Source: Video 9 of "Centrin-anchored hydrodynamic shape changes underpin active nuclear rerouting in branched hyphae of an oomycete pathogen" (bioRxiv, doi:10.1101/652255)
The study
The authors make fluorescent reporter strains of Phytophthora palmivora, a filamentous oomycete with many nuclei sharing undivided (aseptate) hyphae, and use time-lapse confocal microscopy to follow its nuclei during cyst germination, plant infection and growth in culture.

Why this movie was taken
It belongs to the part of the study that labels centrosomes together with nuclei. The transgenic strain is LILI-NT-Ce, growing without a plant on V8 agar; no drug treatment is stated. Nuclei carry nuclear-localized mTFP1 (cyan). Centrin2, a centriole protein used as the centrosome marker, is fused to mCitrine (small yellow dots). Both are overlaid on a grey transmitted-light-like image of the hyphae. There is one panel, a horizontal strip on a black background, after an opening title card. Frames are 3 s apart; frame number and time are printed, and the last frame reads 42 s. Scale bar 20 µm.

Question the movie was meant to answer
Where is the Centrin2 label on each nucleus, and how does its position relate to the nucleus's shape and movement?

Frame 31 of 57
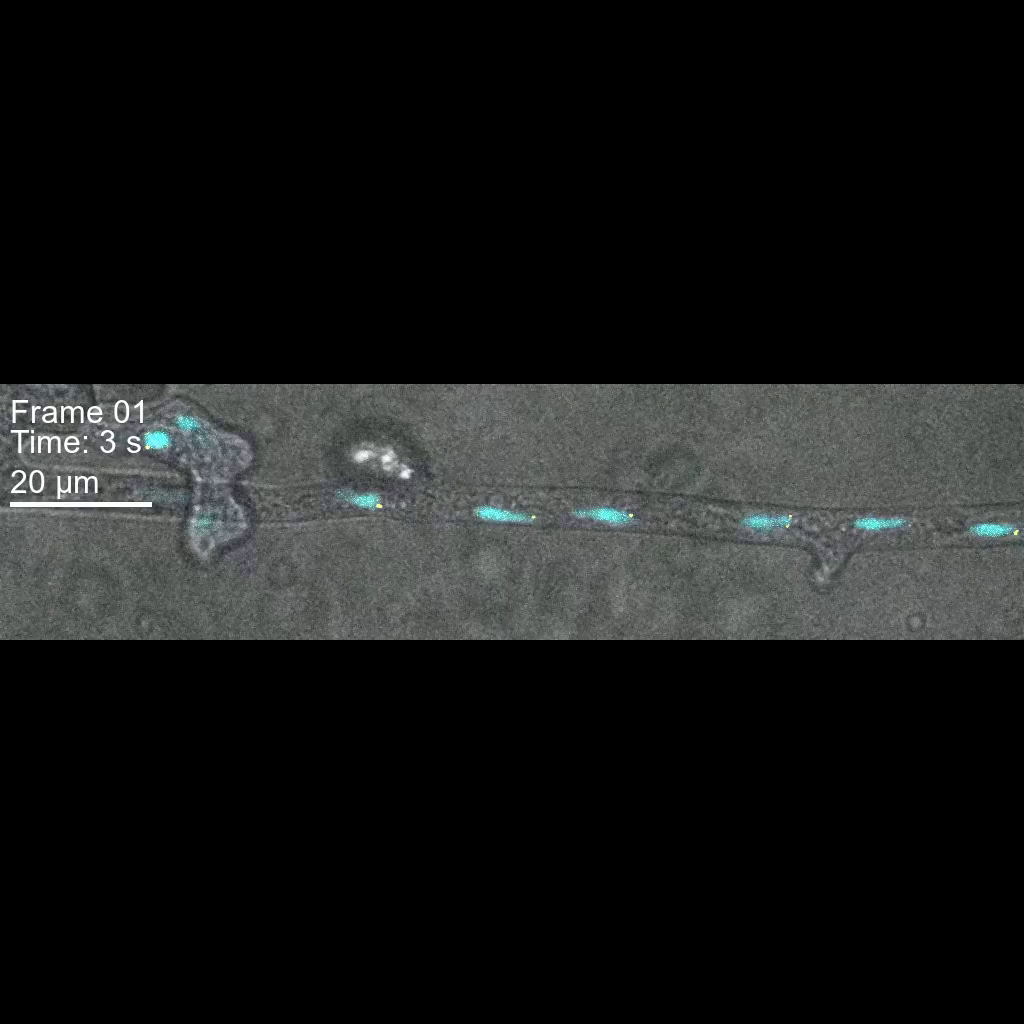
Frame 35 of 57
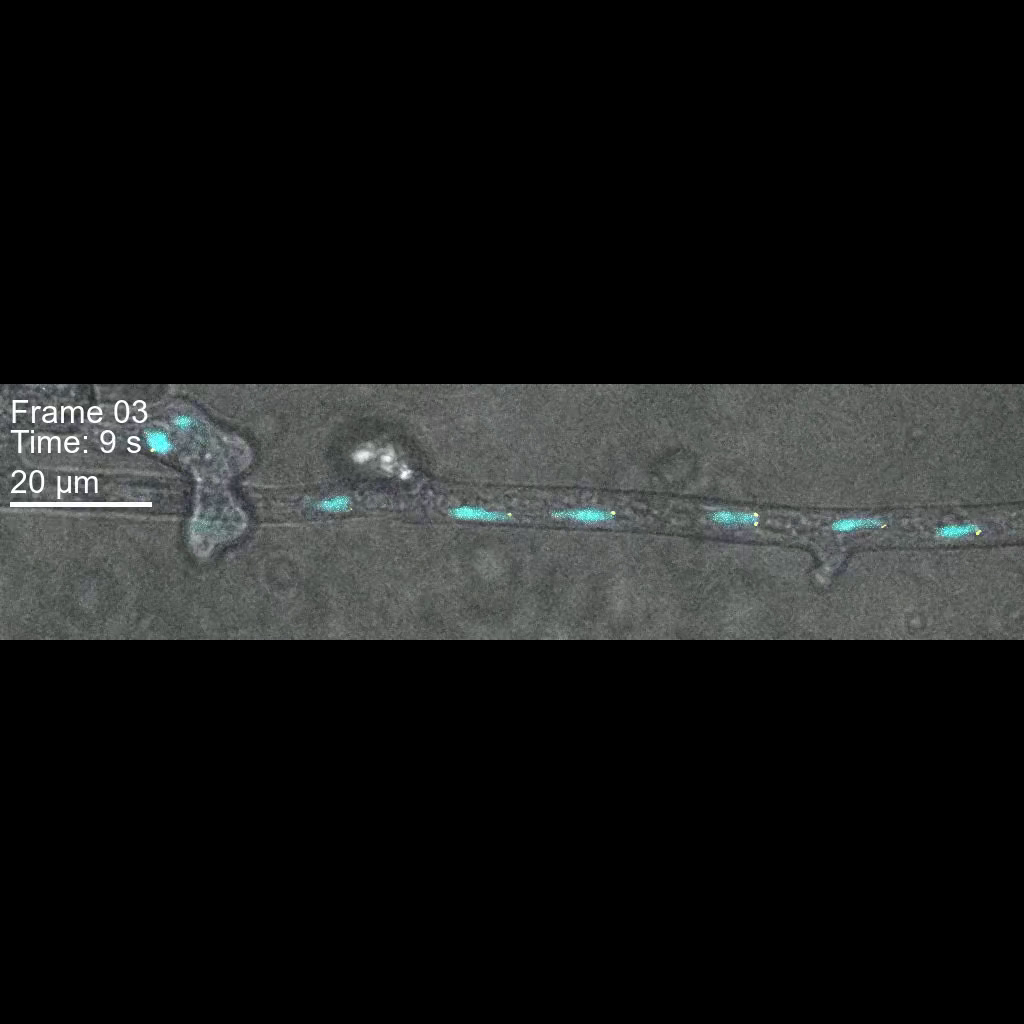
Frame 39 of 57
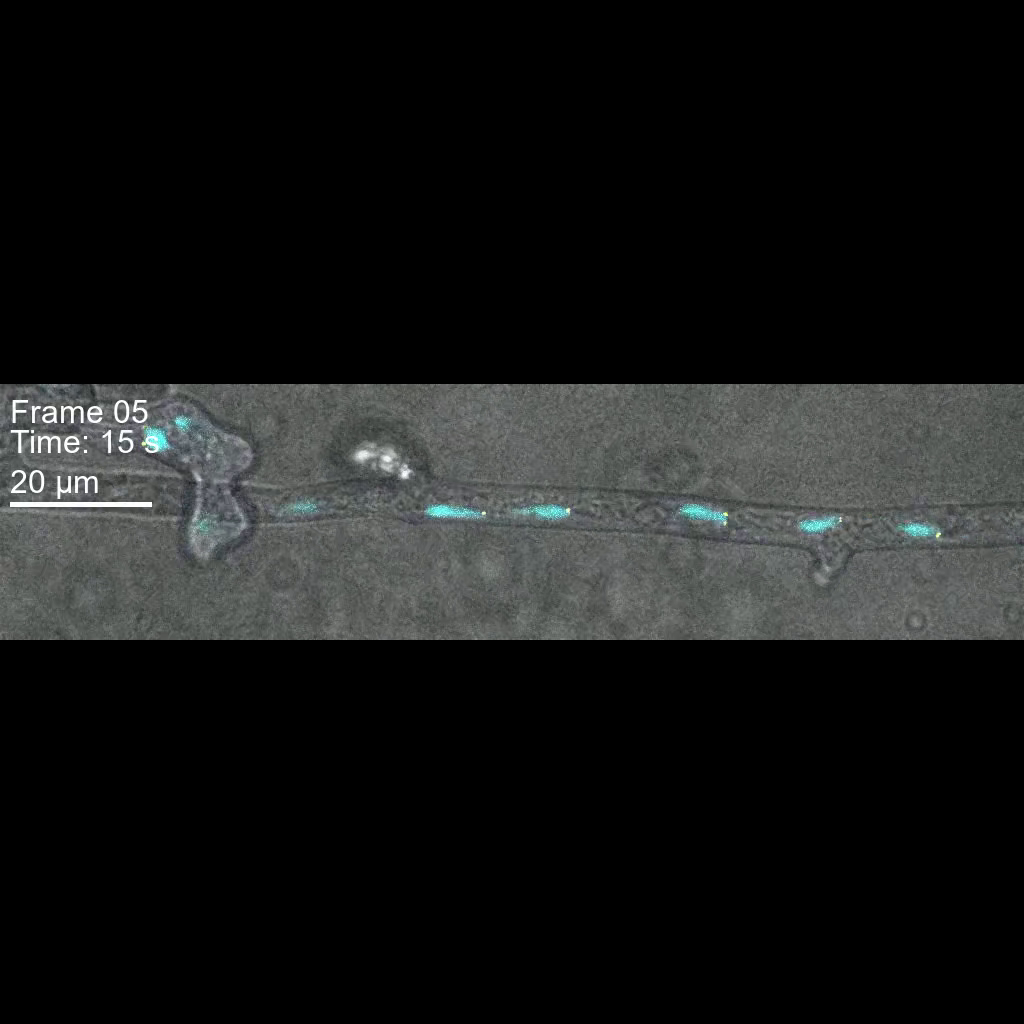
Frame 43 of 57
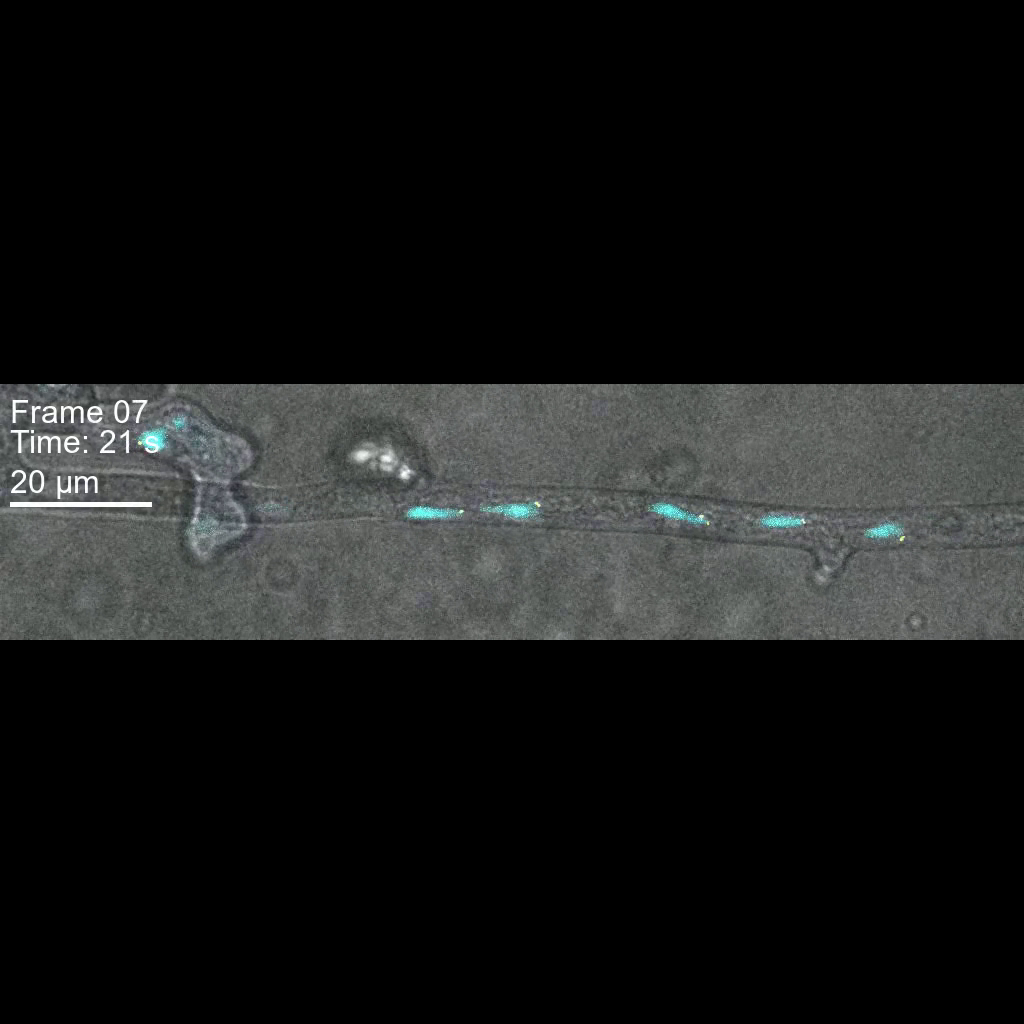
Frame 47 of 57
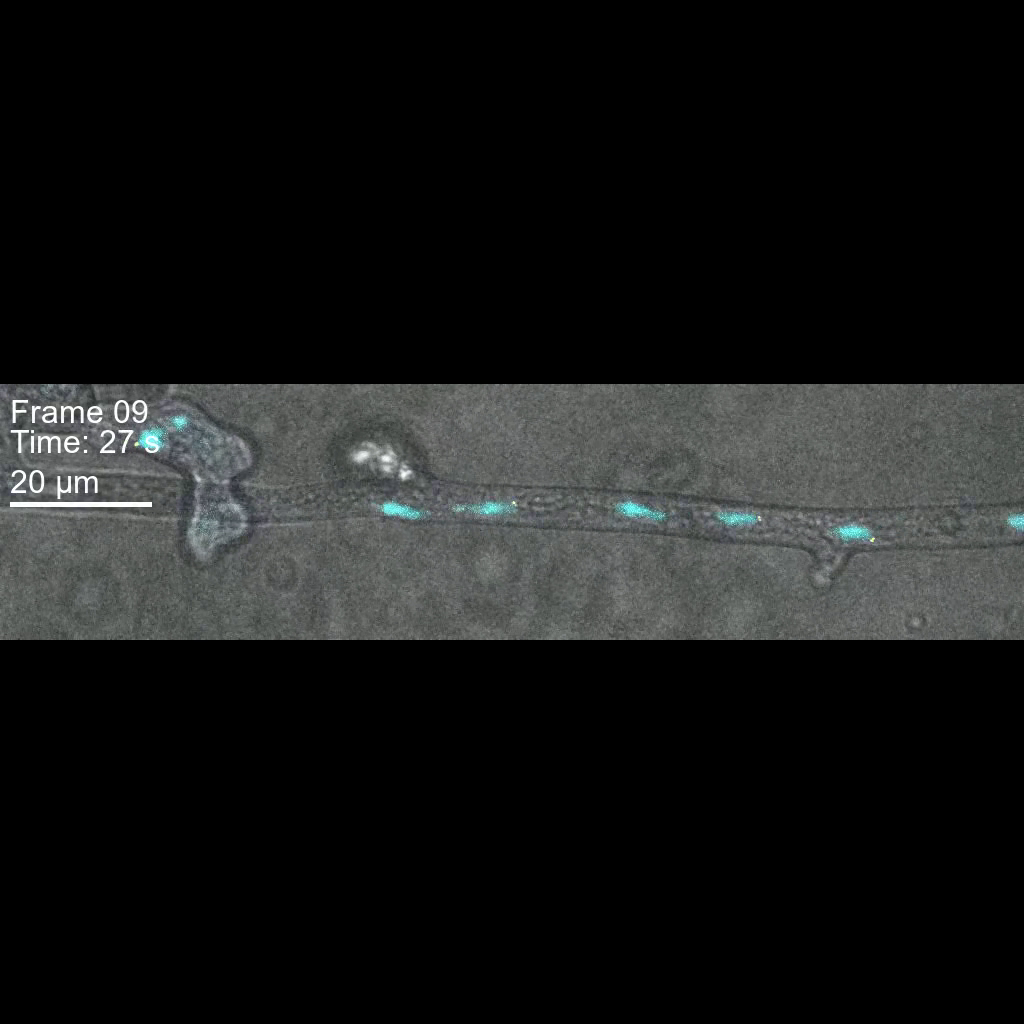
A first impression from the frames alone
The third nucleus's forward tail points at the centrosome of the nucleus ahead and the pair closes up, suggesting possible coupling between nuclei. Seen: the third nucleus draws out a thin tail at the end without Centrin2, pointing toward the rear Centrin2 of the second. That gap shrinks from about 4-6 µm (3-12 s) to about 2.5 µm (21 s), widens slightly at 24 s, and is only about 1.5-2.5 µm at 36-42 s. The second nucleus is drawn out at its rear (33-39 s) while the third is close behind. Rear drag on the third's own centrosome does not explain a forward tail. Inference: microtubules from the leading nucleus's centrosome may reach back and engage the envelope of the follower, loading the leader's rear and pulling the follower's front, like couplings in a train. The reopening could mean that crowded asters or cytoplasm set a minimum spacing. Confinement, flow in the wake, or part of the nucleus out of focus are simpler alternatives.

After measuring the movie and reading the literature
Nuclei close up without sign of being linked
In a row of nuclei drifting along a water-mould filament, one keeps a dim forward tail and gains on the nucleus ahead, but mainly while that leader moves slowly, and none of the measurements that could be made shows that the two are linked.

The decisive tests of a link between nuclei, a microtubule marker and cutting the gap, cannot be run on these data. What follows is one tailed pair in one 42 s movie, so the cause stays untested.

Six nuclei drift leftward along a Phytophthora palmivora filament, Centrin2 dots trailing. The first reader saw the third nucleus draw out a tail toward the centrosome of the second while the two closed up, and suggested coupling.

Two parts hold. The third nucleus has a dim forward extension in 14 of 14 images, median 3.4 µm against 1.0-1.3 for four others, at every threshold tried. The first nucleus also had one briefly. The centres of the second and third nuclei approach from 15.1 to 10.7 µm.

Three parts do not hold. The tail is not drawn out: it is 3.2 µm at start and end, and unrelated to the gap. It does not aim: its lateral offset equals that of a tail-less pair. The leader is most stretched at 3-6 s, and its rear shortens as the follower nears.

Motion favours a slow leader early on. At 3-21 s the second nucleus moves at 0.55 µm/s, while the third (0.71) matches the fourth and fifth (0.70, 0.75), so it is not pulled ahead of the flow. All four pairs among nuclei two to six change spacing, and one closes with no forward tail.

Some measurements go the other way. Over the whole movie the speed difference between follower and leader is not significant (p=0.26). At 21-42 s both move at nearly one pace (0.63, 0.66), slower than the two nuclei behind, as a pair sharing a load might; the sixth is slower still (0.52). Their step correlation, -0.22, has a range of -0.69 to 0.37 and excludes only strong shared motion.

In Movies 5 and 7, tails did not favour the nearer neighbour (228 of 489; 30 of 74 observations). The test recovers planted tails but has no centrosome label.

The paper already describes nuclei that slow and stretch sternwards, and proposes centrosome anchorage (Figs 4A, 5, 8A); applying that to the second nucleus is inference. What is left is one nucleus with a front extension lacking clear Centrin2, where the paper says the dots sat at the stretched tip in all cases. Focus or a faint second centrosome could explain it. Front-stretched fungal nuclei are known, and internuclear forces are modelled in flies. Volume imaging with a microtubule marker would settle both questions.

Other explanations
1. Microtubule coupling of N2 and N3. For: tail, small gap and slow leader coexist; near-equal pace at 21-42 s. Against: follower not ahead of flow, tail independent of gap, alignment no better than tail-less pairs, leader's rear longest early, no tail-to-neighbour bias in Movies 5 and 7. About 8%.
2. Tail is part of N3 tilted out of focus. For: dim; N3 signal falls from 501 to 303-341 by 39-42 s. Against: tail length unrelated to N3 signal (rho 0.08). About 30%.
3. Second, faint centrosome at the front (Fig 7D, S9: up to 15% of nuclei). For: faint greenish tip pixels at 27-30 s (seen by eye). Against: G-B at the N3 tip is 6-16, within the range of other tips and bodies. About 10%.
4. Crowding or asters set a minimum spacing. Against: reopening about the size of the scatter; nuclei overlap elsewhere (Fig 7F). About 4%.
5. Position-dependent flow. At x=400-500 N2 averages 0.58 and N3 0.68 µm/s, weakly against. About 10% as a contributor.
Percentages on tail origin (2, 3) and on closing (1, 4, 5) are separate scales.

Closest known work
Nearest: PMC6775453, the published source (passages read). Same: rear Centrin2, sternward stretch, differing speeds. Left as new: one drifting nucleus with a front extension lacking clear Centrin2.
PMC13556228 (passages read): Podospora male nuclei stretched at the front along microtubule bundles. Same: front extension. Different: other organism and stage, no link to the neighbour's centrosome.
PMC8641897 (passages read): attractive internuclear force inferred in fly embryos. Different: cortical array, no tail.
PMC6013246 (passages read): best model has microtubules pushing neighbouring muscle nuclei apart. Different: sign and system.
PMC10911390 (abstract only): aster positioning in fly explants.

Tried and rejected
Centrosome-to-tip gap in every image: dot missing in 5 of 14. Extrapolating the tail onto the neighbour's centrosome: misses 0.2-1.2 µm where the dot was found, too noisy. Second centrosome at the tip: no clear excess. Step correlation: in simulations with planted shared motion of 0.6 µm per step and 0.3 µm jitter, 78% gave r>0.5, but weak sharing (0.3 µm) only 28%, and no neighbouring pair in the movie exceeded 0.19, so the common flow itself is not seen by this test. Tail-to-neighbour test: recovered 1381 of 1382 planted tails, but mixes repeated nuclei and adjacent filaments and has no centrosome label.

